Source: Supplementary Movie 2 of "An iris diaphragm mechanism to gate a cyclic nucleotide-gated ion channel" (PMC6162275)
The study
The authors use high-speed atomic force microscopy (HS-AFM) to image purified, unlabelled SthK channels in lipid membranes, in buffer, and ask how they respond to cyclic nucleotides. cAMP activates SthK; cGMP was already known to inhibit cAMP-induced activity.

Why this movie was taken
It is one of the recordings in which the ligand is changed while one membrane patch is imaged. The patch is a small 2D-crystal of SthK in E. coli lipids, adsorbed on mica. The fluid cell first contains 0.1 mM cAMP; 7 mM cGMP is then added. The moment of addition is not marked in the frames seen. There is no fluorescence: the image is surface topography, with brighter normally meaning higher (no colour scale given). Left panel: frames at 1 per second. Right panel: the same recording, apparently as a 3-second moving average (the description is cut off, but the other movies are made this way). The printed clock runs from 0 to 249 s. Image size is not available. The imaged face is not stated for this movie.

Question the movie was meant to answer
Does the surface or arrangement of the channel crystal change after cGMP is added, and if so, where and when?

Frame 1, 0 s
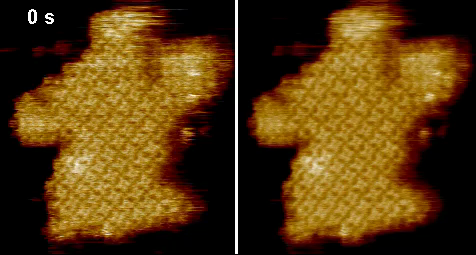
SthK is a tetrameric ion channel: four subunits surround a central pore, and each carries a cytoplasmic cyclic nucleotide-binding domain joined to the pore helices by a C-linker. From other work, cAMP binding rearranges these domains and, through the C-linker, favours pore opening; cGMP also binds but activates poorly, so it can inhibit by taking the same sites. Here a 70-fold excess of cGMP over cAMP should displace most of the cAMP, and the experiment asks whether the channels' exposed surface or packing then changes.

At 0 s the channels are presumably still in 0.1 mM cAMP, and they are packed in a regular lattice, with repeating protrusions and depressions in oblique rows across most of the patch. The lattice is clearer in the right panel, so the channels probably hold their positions over a few seconds. Single subunits cannot be assigned, and the pore state cannot be read from this topography. The protruding lobes at the top, left and upper right show little lattice, perhaps because they hold disordered channels or lipid, or move under the tip. A small area near the left edge stands higher before any visible response, so it should not later be credited to cGMP.

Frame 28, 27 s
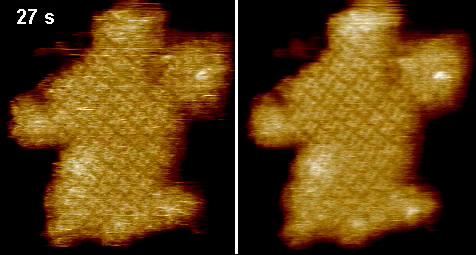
The channels' cytoplasmic or extracellular surface, whichever faces the tip, becomes less well resolved while the crystal itself holds together. The lattice weakens from about 4 s and is poorest around 9 s, even in the averaged view. It then partly returns from about 14 s with the same spacing and row direction, so the channels probably stayed packed rather than dissolving and reassembling. By 27 s the averaged view again shows repeating units across the upper and central patch, but the lower third, well ordered at 0 s, remains blurred.

No ligand change is marked in this stretch, so the channels are presumably still in cAMP. The streaks around 9–18 s fit tip or fluid disturbance, which would blur the whole sheet. One loss is local and so less easily blamed on the tip: at the left margin, just below the raised area, the repeat seen at 0 s has gone by about 24 s and the membrane stands higher. Channels there may be leaving the shared conformation early, or lifting off the mica.

The lower-right corner also stands higher, a possible local change to follow. Bright spots in the upper-right lobe shift between frames, supporting loosely held material there, and the patch margin below it has been modestly reshaped.

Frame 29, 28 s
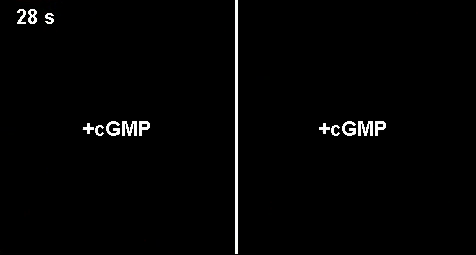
The channels now enter the cGMP phase: the +cGMP card at 28 s marks the addition and hides the patch, so it shows no structural response. If the card marks the true moment of addition, the fading and partial return of the lattice, and the raised lower-right corner, all happened in cAMP alone. They set the baseline: an ordered upper and central crystal at 27 s, with a poorly resolved lower third, in which a brief loss of contrast is not a ligand effect.

From here cGMP must mix and diffuse to the membrane, then take binding sites as cAMP leaves. How many it takes depends on relative affinity as well as its 70-fold excess. Mixing probably takes seconds or longer, and the card may hide a pause. A convincing response would be a sustained change in channel surface or packing, beyond that baseline.

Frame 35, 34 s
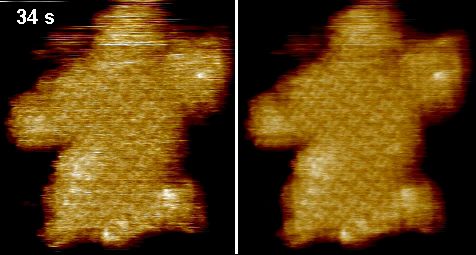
The channel crystal has come through the cGMP addition as a coherent sheet: when the patch reappears at 34 s it keeps its body and its top, left and upper-right lobes, so the channels have not dispersed. Their exposed surface is only weakly ordered, with a fine mottled texture across the central patch in the averaged view rather than clear rows. Because order faded similarly in cAMP alone, this cannot yet be credited to cGMP.

The membrane stands higher below the left lobe, at the lower-right corner and at a spot on the bottom edge. The left side and the corner were already raised before addition, so any growth there needs to persist to count. Channels could be changing shape as cGMP replaces cAMP, but lifting off the mica or trapped material would also raise the surface. Streaks beside the top lobe suggest loose material or tip disturbance after the addition. The ligand may also not be fully mixed, and the card hides the first seconds of exchange.

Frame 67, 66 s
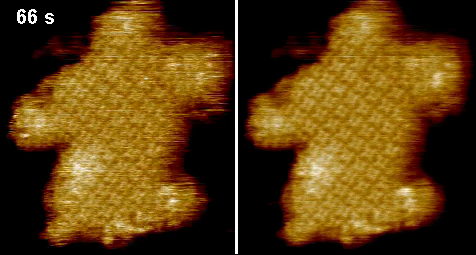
The channels recover their shared, repeating surface in the presence of cGMP without being repacked. Faint oblique rows appear in the averaged view by 39 s, sharpen by 50–55 s, and by 66 s extend into the lower third, which was blurred before addition. At 55 s the repeat is visible even in the single frame. It fades there at 61 s but survives averaging, so that dip is probably noise.

The weak order at 34 s therefore looks transient. The lattice that returns has the spacing and row direction it had at 0 s, and the averaged repeating unit at 50–58 s is nearly identical to the one in cAMP. So most resolved channels probably still hold the conformation they had before addition, and tip or fluid disturbance subsiding is the simplest reason for the recovery. Either cGMP has not yet replaced enough cAMP, or the channels have not yet responded to it.

The membrane below the left lobe and at the lower-right corner stays raised, and the left margin there does not share the recovery. A very tall feature in the upper lobes near 50 s is gone by 55 s, fitting loose material.

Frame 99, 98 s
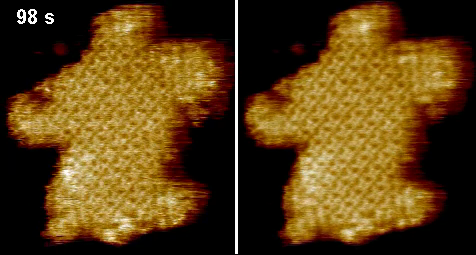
The SthK channels now present a much more uniform surface to the tip, in the strongest order seen so far. The gain is not steady: the repeat weakens at 71–77 s, so the order at 66 s was not yet settled, then begins to return around 82–87 s. By 93–98 s even single frames show regular protrusions around discrete pits. The order improves across the crystal body without an obvious front or change in row direction, so nothing suggests repacking.

The averaged repeating unit keeps the shape it had in cAMP at 0 s; its pits are deeper but no wider. The channels therefore probably still hold their cAMP-like conformation, about 70 s after addition, and a sharper or better-tracking tip explains much of the gain, since scan streaks diminish over the same seconds.

The left margin below the raised area is an exception. It carried the lattice at 0 s, but regains little of it while the crystal beside it sharpens, and it stands higher than before. Channels there may already have changed conformation, or the membrane may be lifting; because this began before cGMP, the ligand cannot be the whole cause. The lower-right corner largely loses its extra height by 98 s, which argues against a lasting ligand response there.

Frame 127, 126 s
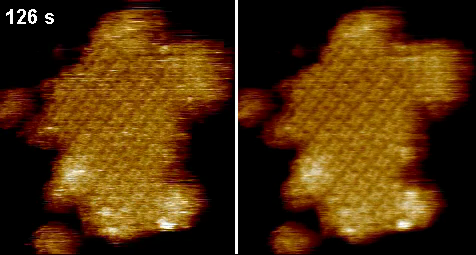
The patch comes apart at its margins while the ordered channel crystal stays connected. The left lobe thins at its neck around 112 s and is free by 114–115 s. A cleft opens across the lower-left corner by 107 s, but low material still bridges it at 117 s and clears only around 121–124 s. Both pieces look rounded, as line tension at a free membrane edge would favour, and the left one has shifted outward.

The lower-left corner showed a weak repeat until about 96 s and none by 104 s, so it seems to have lost its channel order before it broke. The left lobe never showed a clear lattice. The authors describe membrane whose channels have switched to the cGMP resting state breaking away from areas still in the activated state. A mismatch in shape between changed and unchanged channels could strain the join in that way. The images show height rather than state, however, and scanning force or weak adhesion to mica could also help.

The upper and central crystal looks lower from 116–117 s, with fainter pits but persisting rows. Real channel shortening is possible, though a shifted height baseline may explain it. The lower-right corner rises again, so its earlier flattening was not lasting; its height fluctuates.

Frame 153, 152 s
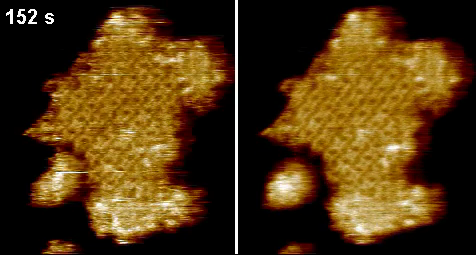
The channels in the bottom strip of the patch lose their repeating surface and stand higher, while the crystal above them stays ordered. The strip had carried the lattice at 0 s and around 90–114 s. By 132–138 s its repeat is gone, and by 144 s it is the tallest part of the attached sheet, with a sharp border against the crystal. Pits are crisp just across that border at 139–143 s, so a blunt tip cannot explain the loss. The strip is a good candidate for channels that have changed conformation in cGMP, because in a companion recording of another patch cGMP also turned the lattice into a taller surface without pits. Membrane lifting is the main alternative.

The raised area below the left lobe then breaks away: it is broadly attached at 151 s, and at 152 s only low material still joins it to the crystal. It too carried lattice at 0 s, so it is former crystal. Its lower part lost the repeat before cGMP, and the part next to the crystal kept one until about 144 s. The left fragment is out of view by 148 s, and the lower-left one has moved toward the bottom edge by 152 s, fitting weak adhesion to mica.

The upper crystal's lower height evens out by 152 s, so the lowering noted at 126 s was transient.

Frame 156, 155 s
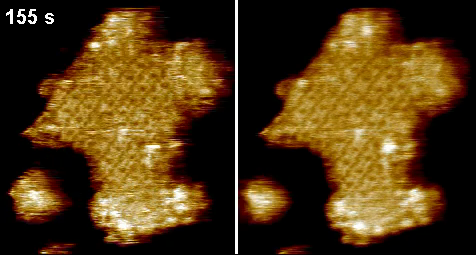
The SthK crystal keeps its packing after losing the raised island, so the island was not needed to hold the channels together. A clear gap opens at 153 s. The island then stays almost still for a second before moving away from the fresh edge, toward the left and bottom, by about one lattice repeat between 154 and 155 s, and it turns from elongated to more compact. It is probably a weakly adsorbed piece of membrane rounding up under line tension while the tip or fluid moves it. The lower-left fragment also shifts farther out of view.

Channel rows persist close to the torn edge, which neither frays nor recedes visibly, and the repeating unit still has the shape it had in cAMP. The remaining crystal therefore probably still holds channels in the activated conformation, joined to a bottom strip that stays tall and shows no repeat. The membrane tore along the border between the taller area and the crystal, as the authors describe for resting against activated membrane. That fits strain at such a border, but does not prove it.

A tall spot on the crystal's right margin becomes more distinct. It could be channels lifting or changing shape, or trapped material.

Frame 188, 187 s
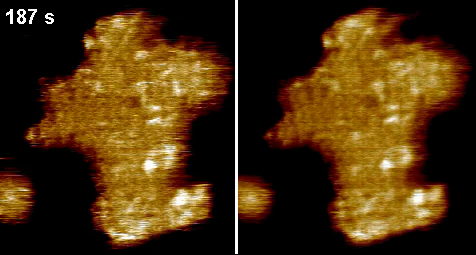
The SthK channels lose their repeating surface region by region while the sheet stays in one piece. The repeat goes first beside the tall spots on the right of the central crystal (about 156 s), then from the narrow lower crystal (about 162 s), then from the upper right and left centre (168–174 s). Pits last longest in the upper-left crystal, and fade there between 180 and 186 s. From the lower crystal to the upper left the change crosses five or six lattice repeats in about 20–25 s. One region is blank while another is still crisp, so tip fouling cannot explain the sequence. The upper right also rises as it loses its repeat, while the upper left stays lower.

This fits channels passing from the activated to the resting state as cGMP replaces cAMP, which is how the authors read it; neighbours may help each other switch. A companion recording supports this: another patch kept its lattice through about 225 s of scanning in cAMP, then after cGMP lost it from the margins inward and stood higher. In the related channel MloK1, cAMP-bound domains lie low and stable, whereas unliganded ones rise and blur (PMC5034309). The tapping tip may assist cAMP release, as proposed for MloK1 in the same paper.

Tall spots gather along the right margin and within the crystal, probably lifted channels or settled material. The upper-left edge recedes modestly. The detached island and the crystal both dim at 187 s, so that dip is likelier a height-baseline shift.

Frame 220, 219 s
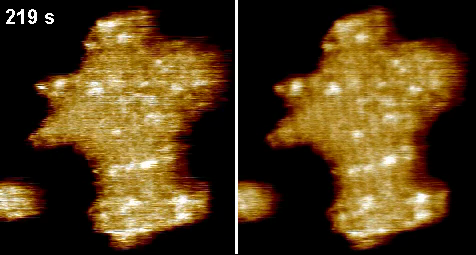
The SthK crystal keeps its packing but no longer shows its former surface anywhere, and it acquires more long-lived raised sites. A weak repeat at about the old pit-to-pit spacing survives in the averaged view, so the channels probably still sit near their lattice positions, but the finer pattern seen at 98 s does not return. That combination fits channels that have changed or become more mobile in place, now over the whole sheet, better than a crystal that has dissolved.

Several tall spots recur at nearly the same place in the crystal, including one in its centre from 192 s and another near the upper-left margin, so tip noise alone is unlikely. They could be channels lifted or tilted out of the sheet, or adsorbed material. By 219 s raised sites line up obliquely across the narrow lower crystal, perhaps along a strained join, though no break follows yet.

The left margin also recedes between its two corners, becoming a clear notch by 203 s, so channels or lipid are lost or rearranged at this free edge. Shape change in cGMP or scanning damage could drive this.

The island moves nearly out of view by 208 s, then returns, so its outward drift was not one-way. Its renewed brightness, together with the crystal's, supports a height-baseline shift at 187 s.

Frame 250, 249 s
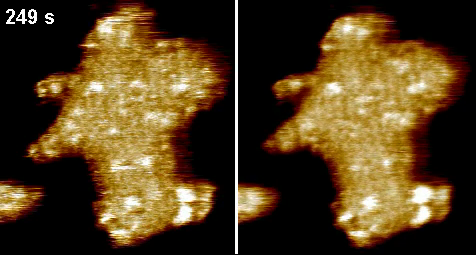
The SthK patch is remodelled at its left edge while its core holds together. The notch in the left margin deepens: membrane beside the upper-left corner is already low by 224 s, and by 249 s that corner is a thin arm on a narrow neck. Elsewhere the outline barely changes, and the narrow lower crystal keeps its width, so this is local loss or rearrangement of channels and lipid at one free edge rather than general erosion.

The oblique line of raised sites stays visible until about 239 s, then largely fades without a break, which weakens my strained-join guess. The lower-right corner gains two persistent, very tall sites, probably piled-up or lifted membrane, since conformational change in lattice channels should be more widely shared.

Only a weak repeat remains after averaging, at about the old pit-to-pit spacing, and the core now stands higher relative to the top lobe than it did in cAMP. A lasting, sheet-wide change of this kind fits channels in the cGMP resting state, as the authors conclude. In their companion recording, scanning another patch in cAMP for nearly four minutes did not remove the lattice, so scanning alone is a poor explanation. Since that was another patch, and no cGMP washout follows here, damage is not fully excluded.

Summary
SthK channels are tetramers whose cytoplasmic binding domains take up cAMP and, through the C-linker, favour pore opening. From other work, cGMP binds the same domains but activates very poorly (PMC6093708). In this movie, packed channels begin as an ordered lattice in cAMP, and order fades and partly returns between 4 and 27 s. After the +cGMP card (28–33 s) the sheet reappears intact but weakly ordered. The same repeating surface returns by 66 s and is sharpest around 92–110 s. Margins then break away: the left lobe by 114–115 s, the lower-left corner by about 121–124 s, and a raised piece of former crystal at 152–153 s. Meanwhile the bottom strip loses its repeat by 132–138 s and stands higher. From about 156 s the loss spreads through the remaining crystal and reaches the upper left last, at 180–186 s. By 249 s the sheet is higher relative to its top lobe, knobbly and only weakly periodic, with a notched left margin, but its core remains one piece. Pore state was never visible.

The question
Largely yes. After cGMP the channel surface changes lastingly, but late and region by region. The averaged repeating unit at 50–58 s, 100–108 s and even 153–158 s is nearly the same as in cAMP at 0 s, so the strong order at 98 s is not a new state. The change is the loss of that pattern, with a rise in height: at the bottom by 132–138 s, right centre about 156 s, lower crystal about 162 s, upper right and left centre 168–174 s, and upper left 180–186 s. Because crisp and blank regions coexist, tip quality cannot explain it. Row direction holds while rows are resolved, so gross repacking is unlikely. The authors read this as passage from activated to resting channels, with switched membrane breaking off first. A companion recording supports cGMP as the cause: another patch kept its lattice for about 225 s in cAMP, then lost it from the margins inward after cGMP. Limits remain: part of the left margin lost its repeat before cGMP, and this patch has no washout.

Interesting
First, the change travels. From the bottom strip to the upper-left crystal it crosses about seven lattice repeats in roughly 50 s. Neighbouring channels may switch cooperatively, or cGMP may exchange more easily at free edges. I am fairly sure of the order, less of the cause. Mapping the front at several cGMP concentrations would separate these.

Second, membrane that had lost its lattice tears from membrane that kept it (107–153 s). The raised piece and the lower-left corner both carried a repeat earlier, so they were not simply disordered from the start. A mismatch between channel shapes could strain the border. Confidence is moderate; varying tip force and ligand separately would help.

Third, a weak repeat near the old pit-to-pit spacing survives at 249 s although the finer pattern is gone. The channels may stay in place while their binding domains rise or become mobile, as unliganded MloK1 does (PMC5034309). Confidence is low to moderate. Measuring heights against mica, and returning the same patch to cAMP, would test it.

